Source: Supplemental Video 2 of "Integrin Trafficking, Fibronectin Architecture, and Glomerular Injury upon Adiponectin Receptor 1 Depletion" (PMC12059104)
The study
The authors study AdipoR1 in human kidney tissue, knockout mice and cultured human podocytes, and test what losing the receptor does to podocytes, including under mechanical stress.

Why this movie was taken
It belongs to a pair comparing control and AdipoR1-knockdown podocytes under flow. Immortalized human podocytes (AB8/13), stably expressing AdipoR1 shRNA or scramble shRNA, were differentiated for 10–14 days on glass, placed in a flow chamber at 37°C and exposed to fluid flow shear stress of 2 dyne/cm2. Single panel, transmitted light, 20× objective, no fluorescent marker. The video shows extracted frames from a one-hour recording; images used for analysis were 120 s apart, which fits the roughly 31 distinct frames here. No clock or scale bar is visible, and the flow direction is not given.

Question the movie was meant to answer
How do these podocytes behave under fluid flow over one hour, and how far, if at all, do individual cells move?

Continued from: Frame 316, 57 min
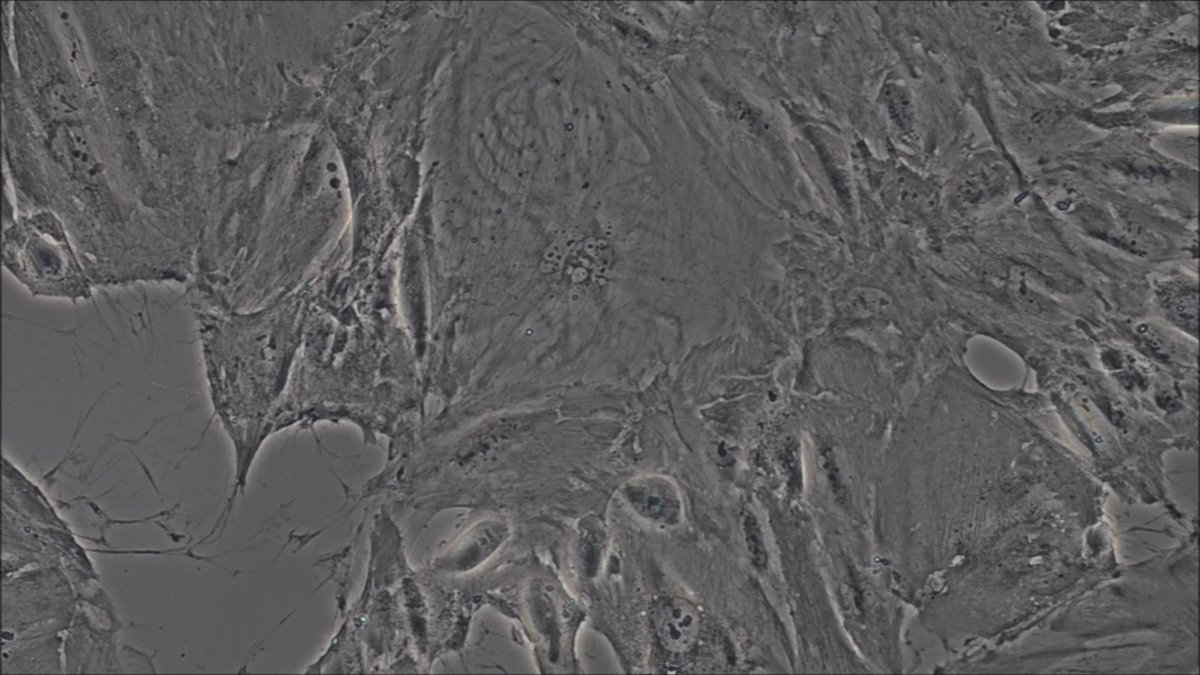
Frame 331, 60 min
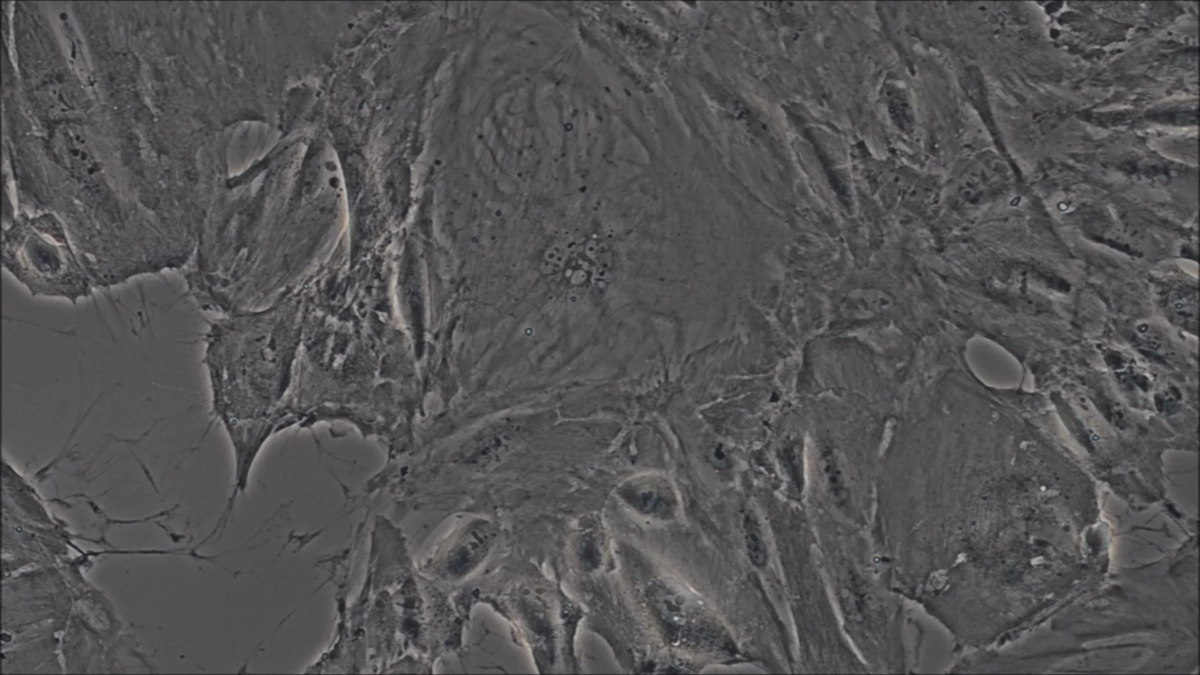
The podocyte layer has opened at a further site in the last image. Above the large gap, a broad cell's upper border separates from its neighbour, leaving a smooth pale opening crossed at its lower edge by a short dark strand. This resembles the first tear: attachments probably gave way and the freed, actin-rich margin recoiled and folded. It did not start from nothing, because the pale patch seen in earlier frames lies at one end of the opening. Its speed is uncertain too: quiet regions differ from the previous frame by about as much as over six or more ordinary steps, so images were probably left out, and slow enlargement is as possible as a sudden tear.

Around the first tear, the slender cell broadens and moves into the opening until it fills much of it. Below the oval cell, the cell with a clear nucleus and large nucleoli thickens: its nuclear outline blurs, dark cytoplasm gathers beneath it and a faint ridge on its flank becomes long and bright, probably as it contracts. The image is also darker, so halo brightness is a weak guide. The pale cleft beside the slender cell partly closes, so it was not simply progressive junction loss.

The small hole shrinks further, to about half its starting area, and the lower-left cell retracts again. The central cell's granules stay put: over the hour, border shifts are large locally while most cells move little.

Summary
Differentiated podocytes stay on a surface by balancing actomyosin tension against junctions and substrate adhesions, while flow adds drag. Here that balance fails locally. By 3 min a border below the central cell tears, probably recoiling under prestress, and the slender cell beside it is stretched by about a third. A neighbouring border slips by 19 min, and by 30 min the slender cell has moved into the tear and become a lens. From 38 to 57 min these cells adjust slowly, while a pale patch develops above the large gap. By 60 min that site has become a second opening and the slender cell fills much of the first.

Slower changes run throughout. The small hole loses about half its area, the lower-left cell steadily withdraws from the large gap, and a border near the layer's far margin retracts over strands. The central cell's granules barely move, and no followed cell visibly detaches.

The pace is uncertain in two places. Between the 27 and 30 min frames, and again before the last, quiet regions change as much as over about five to eight ordinary steps. Images were probably left out there, so those two changes cannot be called sudden, and the nominal times are approximate.

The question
The movie partly answers it. Most podocytes remain attached and nearly in place: the central granule cluster lies almost where it began. Movement is uneven. The slender cell shifts by roughly three-quarters of its starting length; the oval cell moves much less. Much of the remaining change is border recoil, edge retraction, hole closure or reshaping, with no shared drift evident. Distances and speeds need a scale, and alignment with flow needs its direction.

The paper's companion movie, the scramble control by file order, also shows parting borders, a straight dark free margin and reshaping cells. Local yielding is therefore not unique to this movie. Its cells are sparser and the field different, so one pair cannot rank the two lines, and without a static recording neither shows what flow caused.

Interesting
First, both openings carry dark marginal strands, suggesting stored contractile tension released when junctions or adhesions fail. The first was abrupt at this sampling; the second grew at a site already altered and its speed is unknown. I am confident of the openings, moderately so of the mechanism. Test with LifeAct and paxillin imaging at one-second intervals, laser cuts and low-dose blebbistatin, with and without flow.

Second, the slender cell is stretched, then moves into space exposed by its neighbour. It could be crawling into free space or being pulled by remaining attachments. The displacement is clear, the cause uncertain. Traction-force microscopy with labelled adhesions, plus cutting its attachments, could separate these.

Third, the small hole becomes smoother and halves in area, while the lower-left cell retracts and leaves strands on newly exposed glass. Free edges may therefore differ between closure, by purse-string tension or by spreading, and retraction with fibres left behind. I am sure of the changes, but only tentative about a purse-string. Imaging actin, myosin and membrane at both edges would test this.

